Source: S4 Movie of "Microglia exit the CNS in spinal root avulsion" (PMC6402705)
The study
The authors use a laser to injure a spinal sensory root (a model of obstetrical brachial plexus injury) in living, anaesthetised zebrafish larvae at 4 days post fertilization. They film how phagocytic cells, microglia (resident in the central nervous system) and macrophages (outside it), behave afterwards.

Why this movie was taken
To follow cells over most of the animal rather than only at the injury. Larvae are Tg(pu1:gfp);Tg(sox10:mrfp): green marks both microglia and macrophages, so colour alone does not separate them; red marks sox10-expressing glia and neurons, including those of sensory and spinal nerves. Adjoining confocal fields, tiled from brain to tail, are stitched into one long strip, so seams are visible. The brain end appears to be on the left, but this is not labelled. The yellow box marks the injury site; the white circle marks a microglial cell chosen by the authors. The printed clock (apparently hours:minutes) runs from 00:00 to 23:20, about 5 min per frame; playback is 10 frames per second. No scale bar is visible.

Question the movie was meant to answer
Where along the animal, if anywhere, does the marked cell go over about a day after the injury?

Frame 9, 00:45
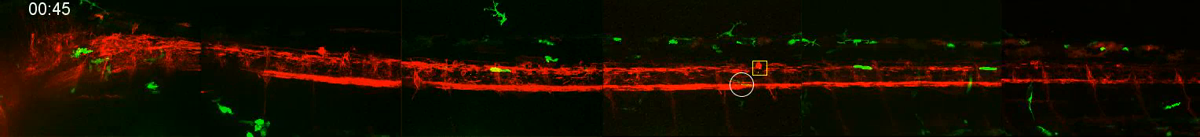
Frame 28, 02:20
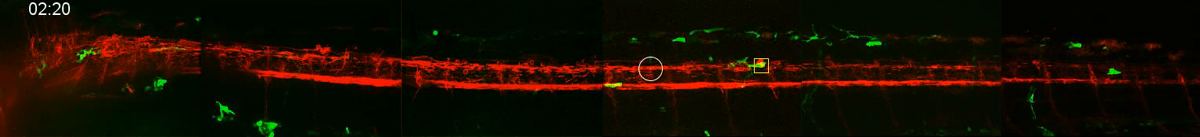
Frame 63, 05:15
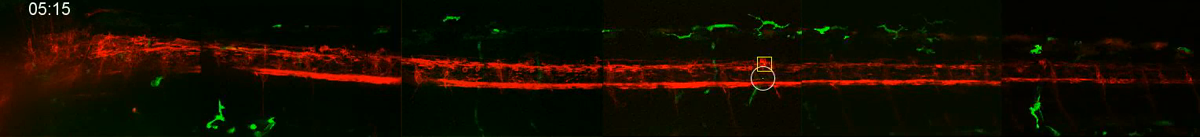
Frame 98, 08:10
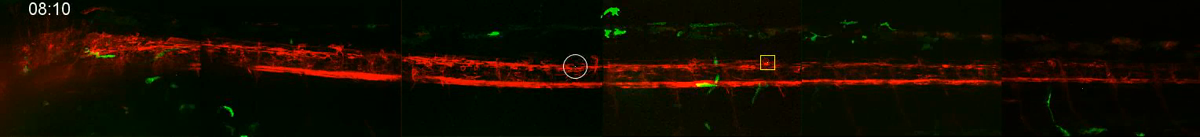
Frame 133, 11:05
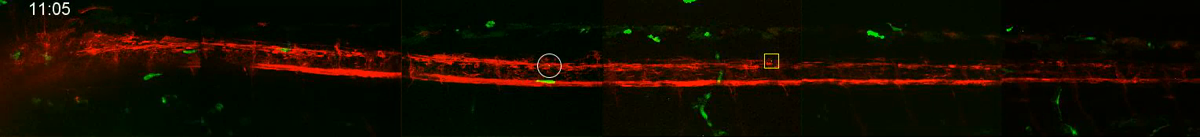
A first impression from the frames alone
The marked cell's excursions widen and straddle the injured root instead of drifting one way. Seen, relying on the authors' circle: the first excursion turns about two segments headward, and the next brings the cell back only to the root. Later turning points lie about six segments headward, about five tailward and about five and a half headward. Long runs have similar speed both ways, very roughly three to four segments per hour, and most slow before a stall or reversal. Inference: this could be an expanding search around the wound, or a persistent cell confined to a stretch of cord whose centre happens to be near the root. Cells leaving a wound need not pass it six times, so the symmetry deserves a test. One cell gives no statistics.

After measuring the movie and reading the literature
Marked microglia's widening swings look like ordinary patrolling
The circle on one immune cell does swing back and forth past the injured nerve root, but the widening is no more than chance ordering gives, half of the traceable runs of other cells in the same fish also pass the root, and no uninjured whole-cord movie was available to test whether the wound matters.

Does a microglial cell that has visited an injured sensory root search outward from it in ever wider sweeps? The test that would decide this, whole-cord movies without injury or with the injury moved, is not among the available movies. The tests I could run do not support it.

The circle's path is real as drawn: I followed it in all 281 frames. It turns at about two segments headward, at the root, six and a half headward, five and a half tailward and six headward, crossing the root six times. But it is one path with nine turns. Shuffling the order of its runs reproduces the widening 17% of the time. It spends 69% of the day headward, and just one turn is far tailward.

Other cells are the useful comparison. A position-time picture of the cord shows many green streaks running both ways. I traced ten and cut them wherever two traced cells meet, because a pass and a rebound look alike there. Of 28 clean runs, 14 pass the root, and runs do not lengthen over the day. One streak that meets no traced cell crosses the root four times. Against my reading, the circle's two longest runs (629 and 594 px) exceed any clean run of another cell (421 px); longer unmarked trips exist only through meetings, as do the circle's own.

In S6 Movie one microglia shuttles for 18 hours. It turns first near the wound, and its three later wound-side turns all stop well short. Its distance does not grow significantly, although the field cuts off its far turns. In uninjured larvae about 30% of cord microglia already patrol up and down (PMC4553390).

The marked identity needs caution. A dim cell is demonstrable under the circle on several long runs but not in frames 19-47, 75-92, 108-134 or 177-198. Around frames 93-98 the visible streak continues tailward while the circle turns back. The authors may have followed a dimmer cell in the stacks. Turns at frames 62 and 92 coincide with an arriving cell, and the paper reports turning after contact (Fig 4C; S16), but my neighbour test showed no clear enrichment.

The paper states headward then tailward travel and, by legend, plots it from the injury (S11C; image unavailable). I found no claim of widening.

Seen: the circle's path, clean two-way runs in unmarked streaks of one larva, one off-centre shuttler in S6. Inferred: that patrolling explains the marked path, about 70% likely. What makes a cell turn is untested. A wound-centred expanding search is about 5% likely.

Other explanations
1. Tracking error or identity swap behind at least one of the 9 turns (about 40%, compatible with the main explanation). For: weak signal in long stretches; the circle leaves a visible streak at 93-98; bright-in, dim-out at frame 62 allows a swap. Against: the authors had 3D stacks; signal does support several long legs.
2. Turns set by meetings with other cells (about 30% as contributor). For: at 2 of 9 turns (frames 62, 92) another cell is seen arriving; the paper reports direction change in 83-89% of microglial contacts (Fig 4C) and S7 shows one. Against: a neighbour test finds 5 of 9 turns with a bright neighbour against 42% of all frames, no clear enrichment, though it misses dim cells.
3. Fixed home range whose centre happens to lie near the root (about 15%). One path cannot separate it from patrolling.
4. Expanding search centred on the wound (about 5%). For: raw order of the extremes; the two longest legs come late and exceed crossing-free legs of other cells. Against: shuffle p=0.17, headward bias, no lengthening in 28 unmarked legs, S6.

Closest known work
PMC4553390 (Morsch 2015; opened, passages read) is nearest. Same: zebrafish spinal microglia patrol up and down the cord, without a trigger. Differs: 3 dpf, mpeg1 label, average 1.5 um/min, maximum 241 um in under 2 h, no day-long whole-cord track.
PMC6402705 (source; opened in passages): headward then tailward travel measured from the injury.
PMC10562931 and PMC4073275 seen only as search results, not opened.
What is left as new: only a descriptive day-long set of traces in one injured larva, with no clear new biology.

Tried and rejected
Corrected from my first draft: 'equally long trips from the first hour' and 'eleven segments in three hours' rested on streak B, which meets streak D at frames 24-25 and may be two cells; replaced by crossing-free legs. Also corrected: the S6 marker comes near the box but is never inside it in the smoothed track (0 frames). Two early circle-content tests were contaminated by the drawn ring; replaced by a check. Bright-neighbour enrichment at turns: not convincing. Brightness as an identity tag: rejected, it changes across tile seams. Micrometre conversion: not used, no scale bar in the movie. Searches in checks listed no report of a widening wound-centred microglial search.

